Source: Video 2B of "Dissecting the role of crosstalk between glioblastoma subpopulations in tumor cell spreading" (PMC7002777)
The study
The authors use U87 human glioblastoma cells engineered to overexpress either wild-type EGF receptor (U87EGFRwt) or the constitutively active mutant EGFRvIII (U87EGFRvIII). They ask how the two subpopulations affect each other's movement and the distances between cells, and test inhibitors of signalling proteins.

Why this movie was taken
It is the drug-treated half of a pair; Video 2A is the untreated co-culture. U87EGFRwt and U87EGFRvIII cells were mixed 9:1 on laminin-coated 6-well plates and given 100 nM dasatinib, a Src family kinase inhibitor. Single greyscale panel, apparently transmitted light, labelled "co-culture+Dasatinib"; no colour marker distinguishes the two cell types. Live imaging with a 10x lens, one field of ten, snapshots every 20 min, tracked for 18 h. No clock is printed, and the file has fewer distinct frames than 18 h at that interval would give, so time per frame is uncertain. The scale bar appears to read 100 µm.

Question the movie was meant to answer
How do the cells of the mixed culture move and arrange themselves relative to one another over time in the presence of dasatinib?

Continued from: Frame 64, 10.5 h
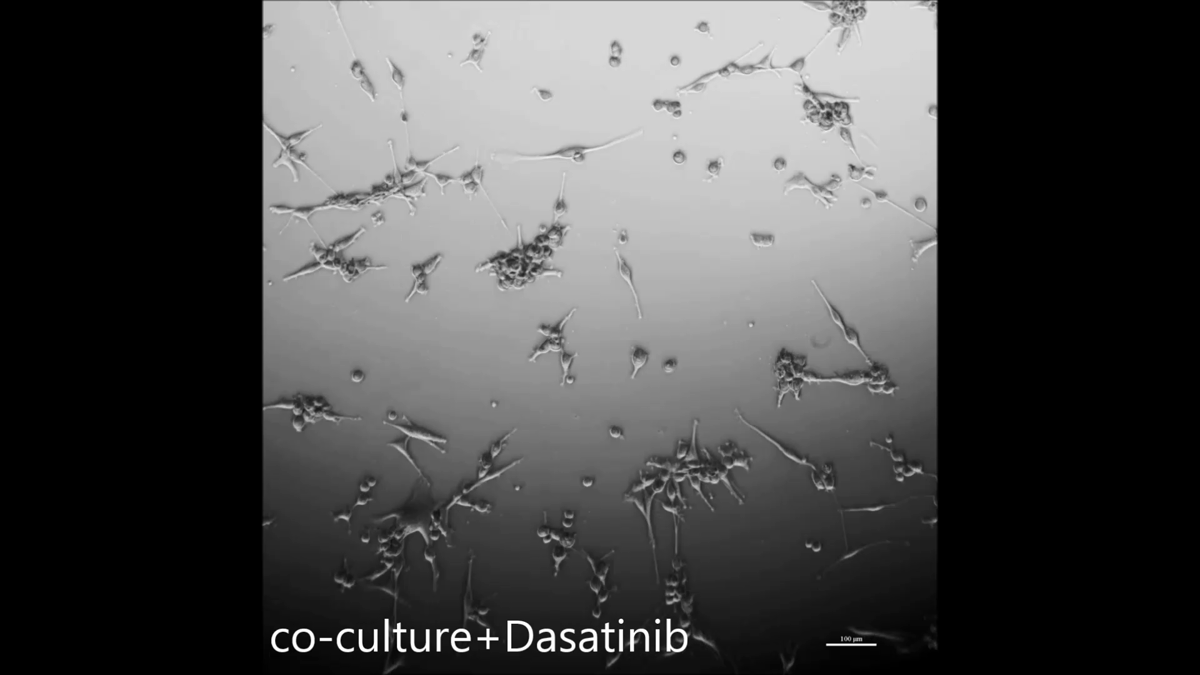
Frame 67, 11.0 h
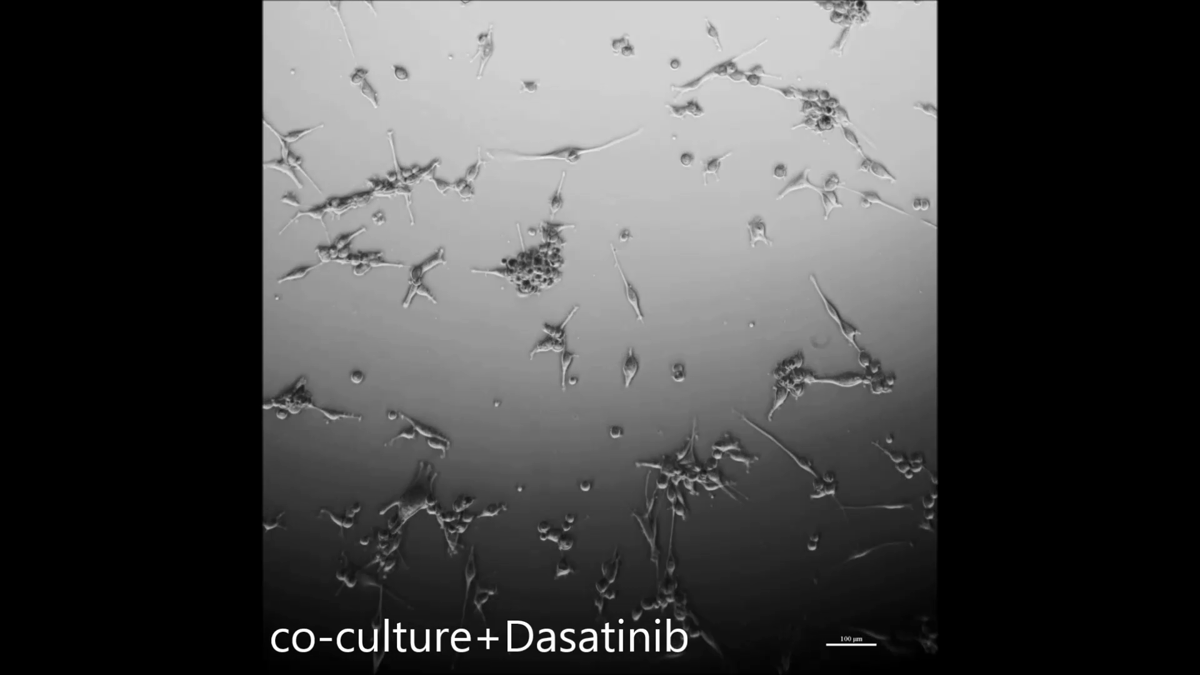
The glioblastoma cells are tightening side branches into rounded clumps while making new anchors and contacts elsewhere. At lower left, the long spindles beside the broad, flat cell have collapsed into a short, bead-like cluster. That cell has retracted sideways but extended stout fingers onto bare laminin, while the nearby spindles have withdrawn the process that reached it. The central node is now a smoother, grape-like mass with one longer left arm; the bundle's facing process has retracted, so that near-contact failed. Cell-cell adhesion and cortical tension probably round the masses where laminin anchors yield.

The small group beside the lower-left network has spread and apparently gained a fine thread to it. At upper right, the cluster has lost its strand to the group above but regained a lower chain.

Some compact cells sprout processes, while one tethered spindle rounds up and detaches. Two single round cells, right of centre and at the right edge, became pairs, probably by dividing. Dasatinib, if active, permits local spreading without general dispersal.

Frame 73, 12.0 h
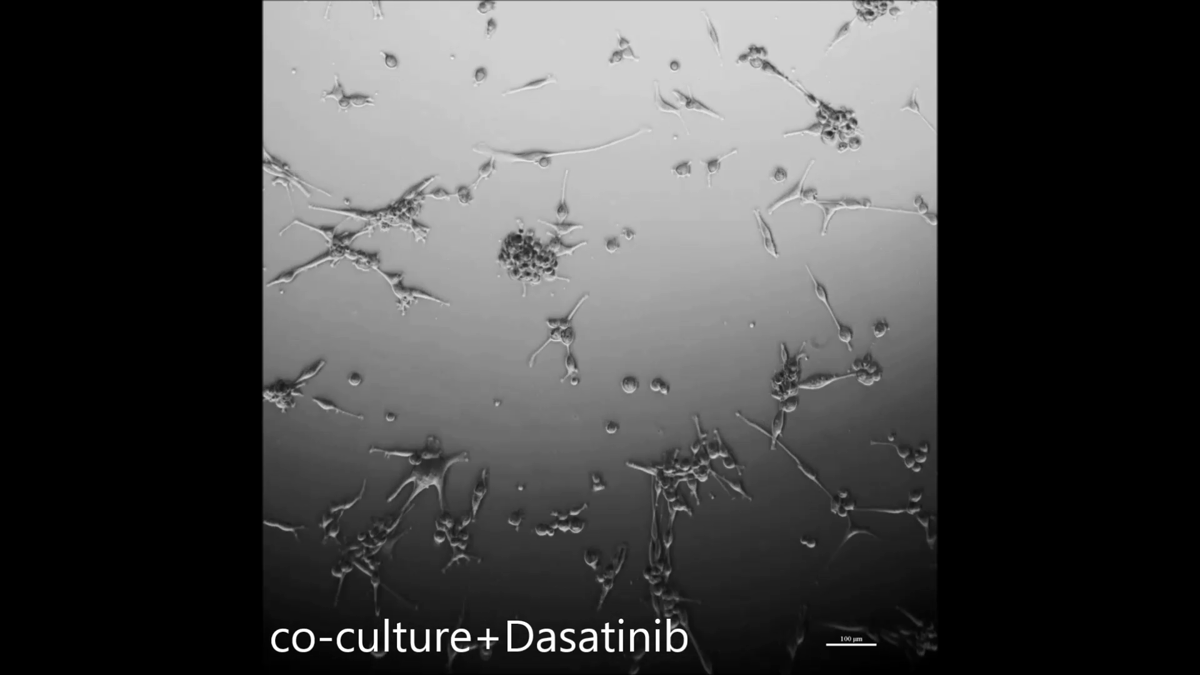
The glioblastoma cells are merging neighbouring groups through new bridges while retracting the side arms that reach bare laminin. At left, the upper bundle pulled in its long upright processes and joined the network below. That network's right process meanwhile reached the small adjacent group, making one crossed network. The central node's left arm first gathered into a spindle-shaped cell, then disappeared as the node became nearly spherical, so that cell was probably reeled in. The upper-right cluster likewise took in its lower chain. Cell-cell adhesion and contractility probably favour rounding where laminin anchors yield.

The spindles beside the broad, flat cell now meet it after their earlier withdrawal, and that cell anchors several stout arms. On the right, a spindle let go of the aggregate, whose lower arm reached the long strand nearby.

Single cells also diverge: two near the centre rounded up, through mitosis or lost grip, while two compact cells elongated. With dasatinib, shape change and linking persist, still without general dispersal.

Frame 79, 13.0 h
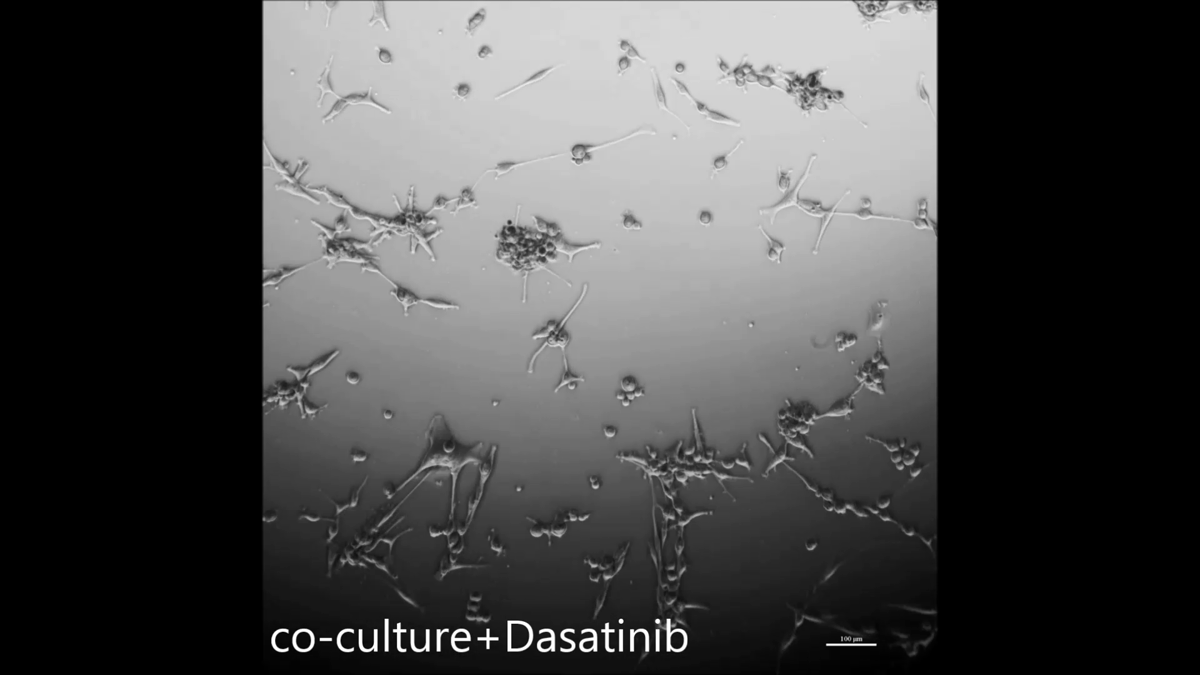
The glioblastoma cells are joining groups into larger networks by two routes: reeling in short bridges and stretching chains across gaps. At upper right, the strand between two groups has shortened into a packed column and drawn the lower cluster up by roughly 100 µm, probably by actomyosin tension as its laminin anchors yielded. The central node took in the cells tethered above it, while the right-hand aggregate lost its upper arms and rounded up. By contrast, the left-edge cells now form a continuous chain into the left network, and that network's upper arm reaches the long spindle, whose body has rounded. On the right, a bead-like clump unrolled along its strand.

Single cells show a range of adhesion. A round cell at right flattened thinly onto laminin, and the broad cell retracted its left arm but widened between struts. One smooth round cell moved about 100 µm without visible processes, so loose drift is likely. Round cells right of centre now form one cluster, by meeting, dividing or both. Still no general dispersal is seen.

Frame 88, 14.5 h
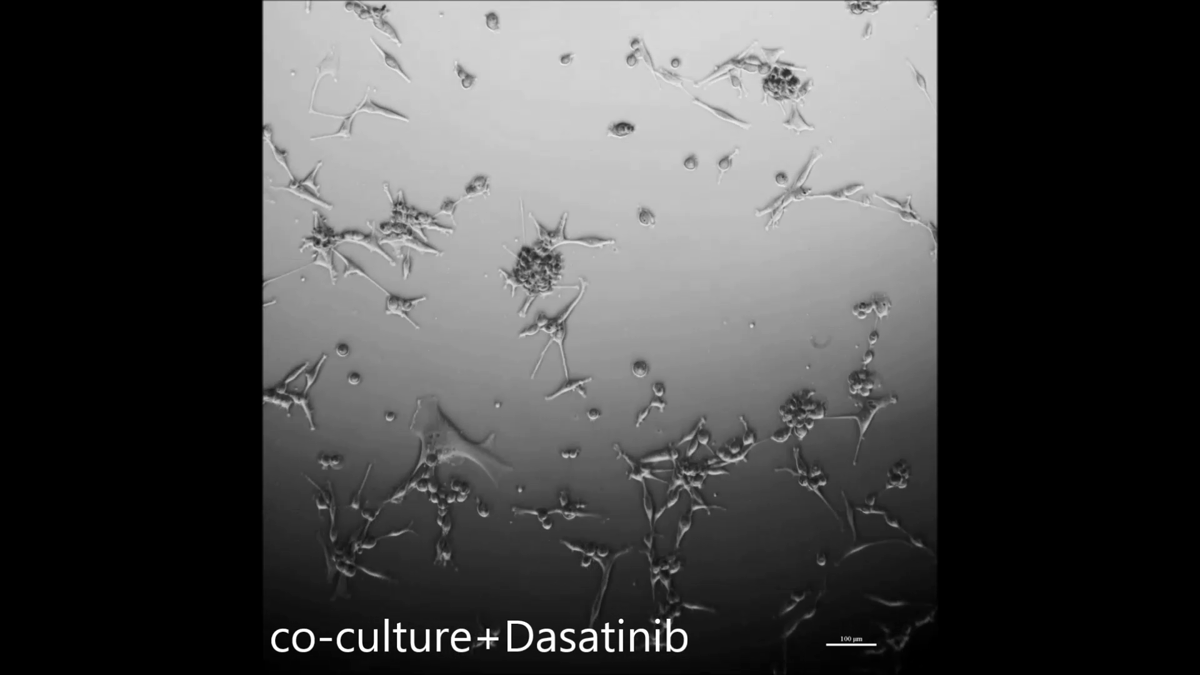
The glioblastoma cells are sorting into tight cores and well-spread edge cells. The upper-right cluster rounds into a grape-like ball, while a round cell at its lower edge flattens onto laminin and its left-hand cells elongate to meet a nearby spindle chain. Probably cell-cell adhesion and cortical tension hold the core, and edge cells gripping laminin escape it. The central node shows the same mix: it rounds up, sprouts branched cells above and shifts toward the group below, with their processes meeting only at the end.

The broad cell spreads a thin, wide sheet as the strut cells at its right gather beneath it, so my earlier idea that broad protrusions are scarce does not hold for every cell.

Links remain temporary. The left-edge chain detaches from the left network, and the lower-right chain breaks up, while the right-hand aggregate gains a fine strand to the neighbouring network. The long spindle above the central node loses both processes, shifts toward its former right tip, briefly re-elongates, then rounds up; the flattened cell at right apparently rounds too, so spreading is reversible.

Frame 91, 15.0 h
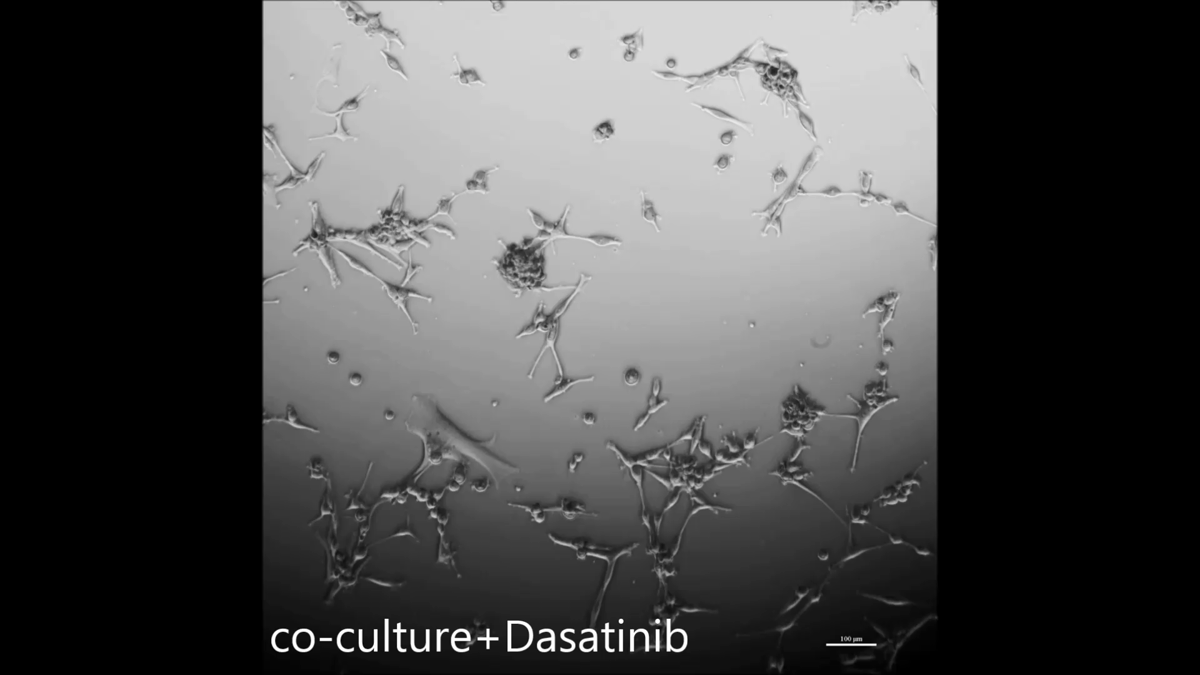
The glioblastoma cells are rounding up their cores again, but the anchored edge cells keep hold, so the networks stay linked. The central node has shed or absorbed most of its lower and left-hand spiky cells and shifted about 30 µm away from the branched cells at its upper right. Those cells stay spread, and the fine process to the group below holds, so this movement stretches contacts instead of closing them. Uneven anchor release under actomyosin tension probably explains it.

In the left network, cells have packed into a continuous row, while the rounded cells of the lower group flattened and joined it through a second strand, closing a loop. At right, the lower ball has merged onto the three-armed cell, and a compact clump has unrolled into a row that rejoins the lower-right chain, broken earlier.

At upper right, the flattened edge cell has narrowed to a tethered spindle, and the neighbouring spindle chain has parted. Turnover of shape and links therefore continues, without general dispersal.

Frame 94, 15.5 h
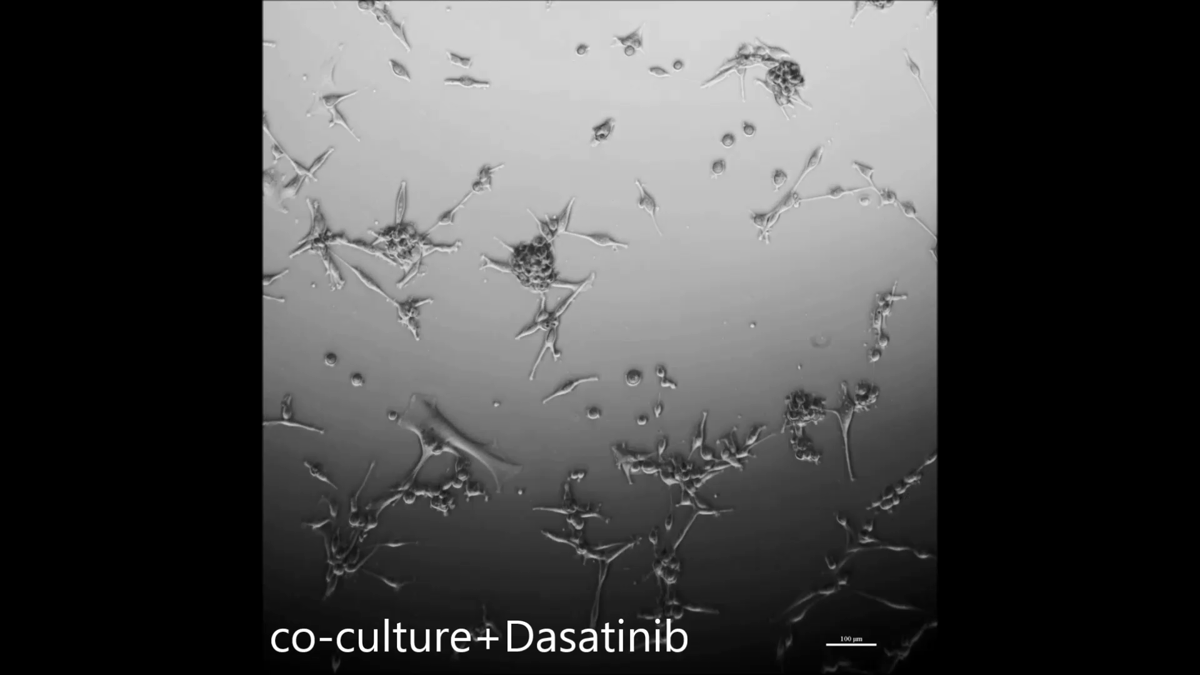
The glioblastoma cells are rounding up their cores again while breaking the extra links between groups. In the left network, the packed row gathers into a grape-like ball and the lower group contracts. Its second strand is lost, so last interval's closed loop opens, though one spindle still tethers it. The central node reverses its drift, pressing against the branched cells it had left, and gains a short second link below and a fork-tipped arm into bare laminin. Tension through uneven anchors probably sets these directions, so such movements are reversible.

At right, the aggregate packs its lower cells beneath it and loses its long strand to the lower-right chain. The lower-centre network drops its left-hand strand.

Some cells escape as the cores tighten: the central group's lowest cell is now a free spindle, and a compact body near the top left appears replaced by two separated cells. Near the upper-right cluster, a free spindle has apparently rounded up. Local release continues, still without general dispersal.

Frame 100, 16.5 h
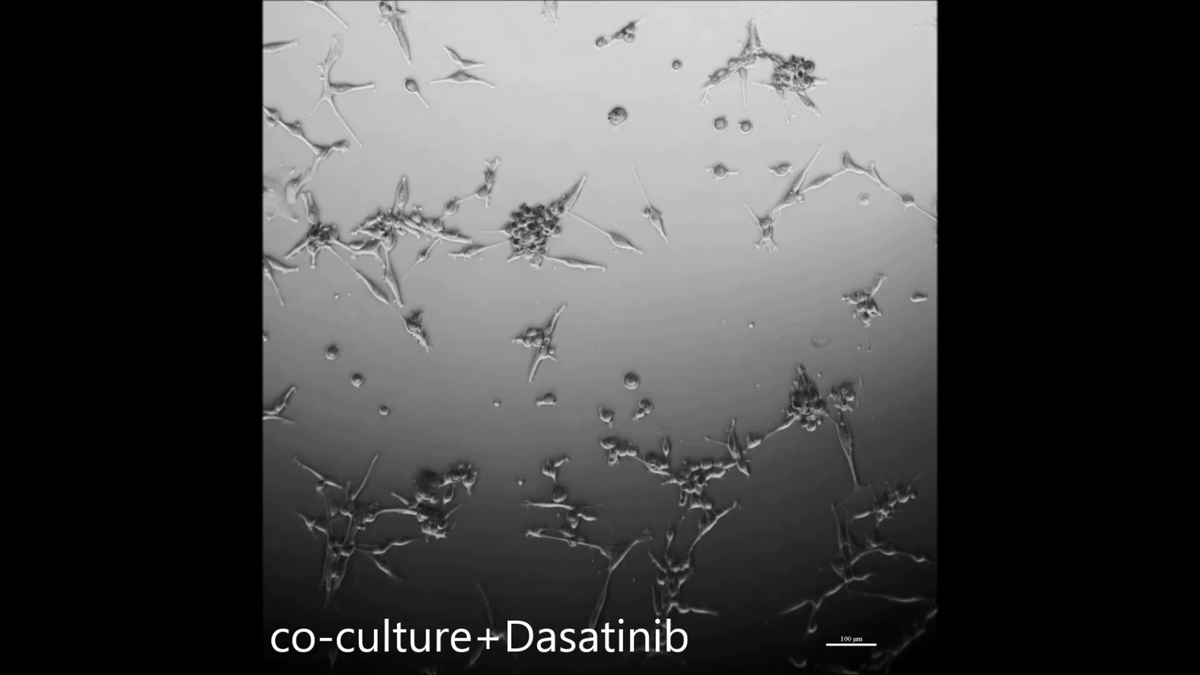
The glioblastoma cells turn their most spread member into a rounded one while the left network does the opposite. The broad, flat cell lets go of its long right end and collapses into a bulbous body on a stalk, which is then drawn more than 100 µm down onto the lower-left network. Its laminin anchors probably yielded to cortical tension and the stalk's pull; mitotic rounding is possible, but no division is seen. Even extensive spreading is therefore reversible.

The central node pulls away from the group below: a forked cell stretches between them on a fine thread, which parts, and that cell stays with the node as a spindle. The left network's ball loosens into elongated cells, with arms nearly meeting the node's left arm.

At right, the aggregate takes in its lower cells as its strand to the neighbouring network thickens, and the bead-like column packs into a star. Near the upper-right cluster, two round cells sprout opposite processes, while the free spindle at centre has apparently rounded up. Dispersal remains local.

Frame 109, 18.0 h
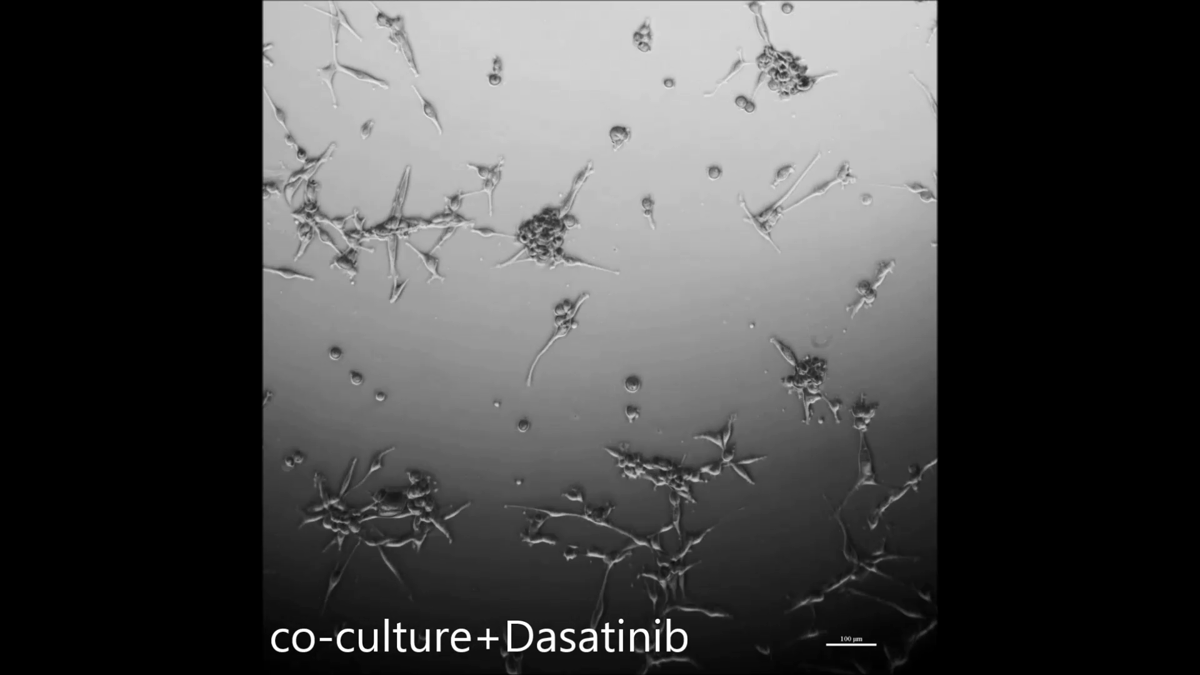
The glioblastoma cells end the movie linking neighbouring groups into longer networks while shedding weak tethers. The clump hanging below the left network is apparently reeled in by more than 100 µm along its spindle, mostly within one interval; that is probably recoil of a tense tether after its laminin anchor failed, rather than crawling. The left-edge chain rejoins that network. A spindle then bridges it to the central node, which has apparently taken in the spindle tethered at its right. The lower-centre groups also connect into one branched network.

Elsewhere anchors or contacts yield: the right-hand aggregate loses its strand to that network and its smaller neighbour, and the upper-right cluster reels in most of its left arm. Near the top, the paired spindles round up. The former broad cell stays a thick dome, now drawn out between two lower-left clusters. It has neither spread again nor divided.

Across the movie, cells given dasatinib keep protruding, contracting and exchanging links, yet bare laminin widens between groups. In the untreated companion culture cells spread and fill such gaps, which supports Src inhibition restraining dispersal. How EGFRwt and EGFRvIII cells differ still needs cell-type labels.

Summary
U87 glioblastoma cells grip laminin through integrins, send out actin-driven protrusions and hold one another by cell-cell contacts. Group shape probably reflects actomyosin tension and cell-cell adhesion pulling inward against laminin grip and protrusion pulling outward. Src kinases normally promote adhesion turnover, and dasatinib blocks them.

At 0 h the cells were already attached, as singles, open chains and small clumps. From 0 to 2 h many cells retracted and strands reeled cells into nodes, and the area they covered fell from about 25% to 20%. By 2.5 h elongated cells and long links had appeared alongside dense aggregates. From 6 to 12 h groups merged, split and reconnected; a bridge formed and parted within one interval by 10 h. From 13 to 16.5 h compact cores coexisted with spread edge cells, and one very broad cell collapsed. By 18 h most cells lay in fewer, larger groups and branched networks, separated by bare laminin. Times are approximate: many snapshots are missing before 2.5 h, and the picture is frozen from then until just before 6.0 h.

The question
In dasatinib, cells of the mixed culture remain motile but mostly rearrange collectively: they extend, attach to neighbours, reel in and let go, without spreading over free laminin. The widest gaps, taken as the 95th percentile of distance from bare laminin to the nearest cell, grow from about 75 to 98 µm. In the untreated companion culture cells elongate and fill the space: covered area rises from about 15% to 32% and the same gap measure falls from about 86 to 52 µm. In the paper's wound movies, treated cells that start spread out gather into clumps by 8 h and leave the wound largely open at 24 h, while untreated cells fill it. Together these support dasatinib causing clustering and limiting dispersal. The laminin comparison is one field each and the treated field already held more clumps at 0 h, so its size of effect is uncertain.

Later work with the same two cell types found that dasatinib (200 nM) shortened how long EGFRwt cells keep their direction in co-culture without changing their speed (PMC12921552), which fits the busy but local movement here. One possible mechanism is lost repulsion: in neural crest, Src and FAK dismantle matrix adhesions at a new N-cadherin contact, helping colliding cells part, and blocking them reduces dispersion (PMC5988567). This movie does not test that, nor show how EGFRwt and EGFRvIII cells are arranged, since they are unlabelled.

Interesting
1. One cell spread far wider than its neighbours (clear from 9.0 to 15.5 h), then collapsed by 16.5 h and stayed a thick dome to 18 h without dividing. It could be a polyploid giant cell or a fusion product. Broad cells also occur in untreated cultures, so dasatinib need not produce them. I am confident of the spreading and collapse, and unsure of the cause. Nuclear and membrane labels with live imaging would test this.

2. Aggregates form round cores with spread, spiky cells at the edge (clearest at 14.5 and 18 h). Edge cells may grip laminin more strongly, or the two EGFR types may sort. The pattern is clear; sorting is a guess. Different fluorescent labels on each type, plus integrin or cadherin blocking, would separate these.

3. Long, thin threads link distant cells, then shorten or part (8.5 to 10 h). They could be contractile tethers, retraction fibres or the tumour microtubes described in other glioblastoma work (PMC12916726). I am fairly confident they bear tension, but not of their type. Laser cutting and recoil, myosin inhibition, and actin, tubulin and dye-transfer imaging would help.

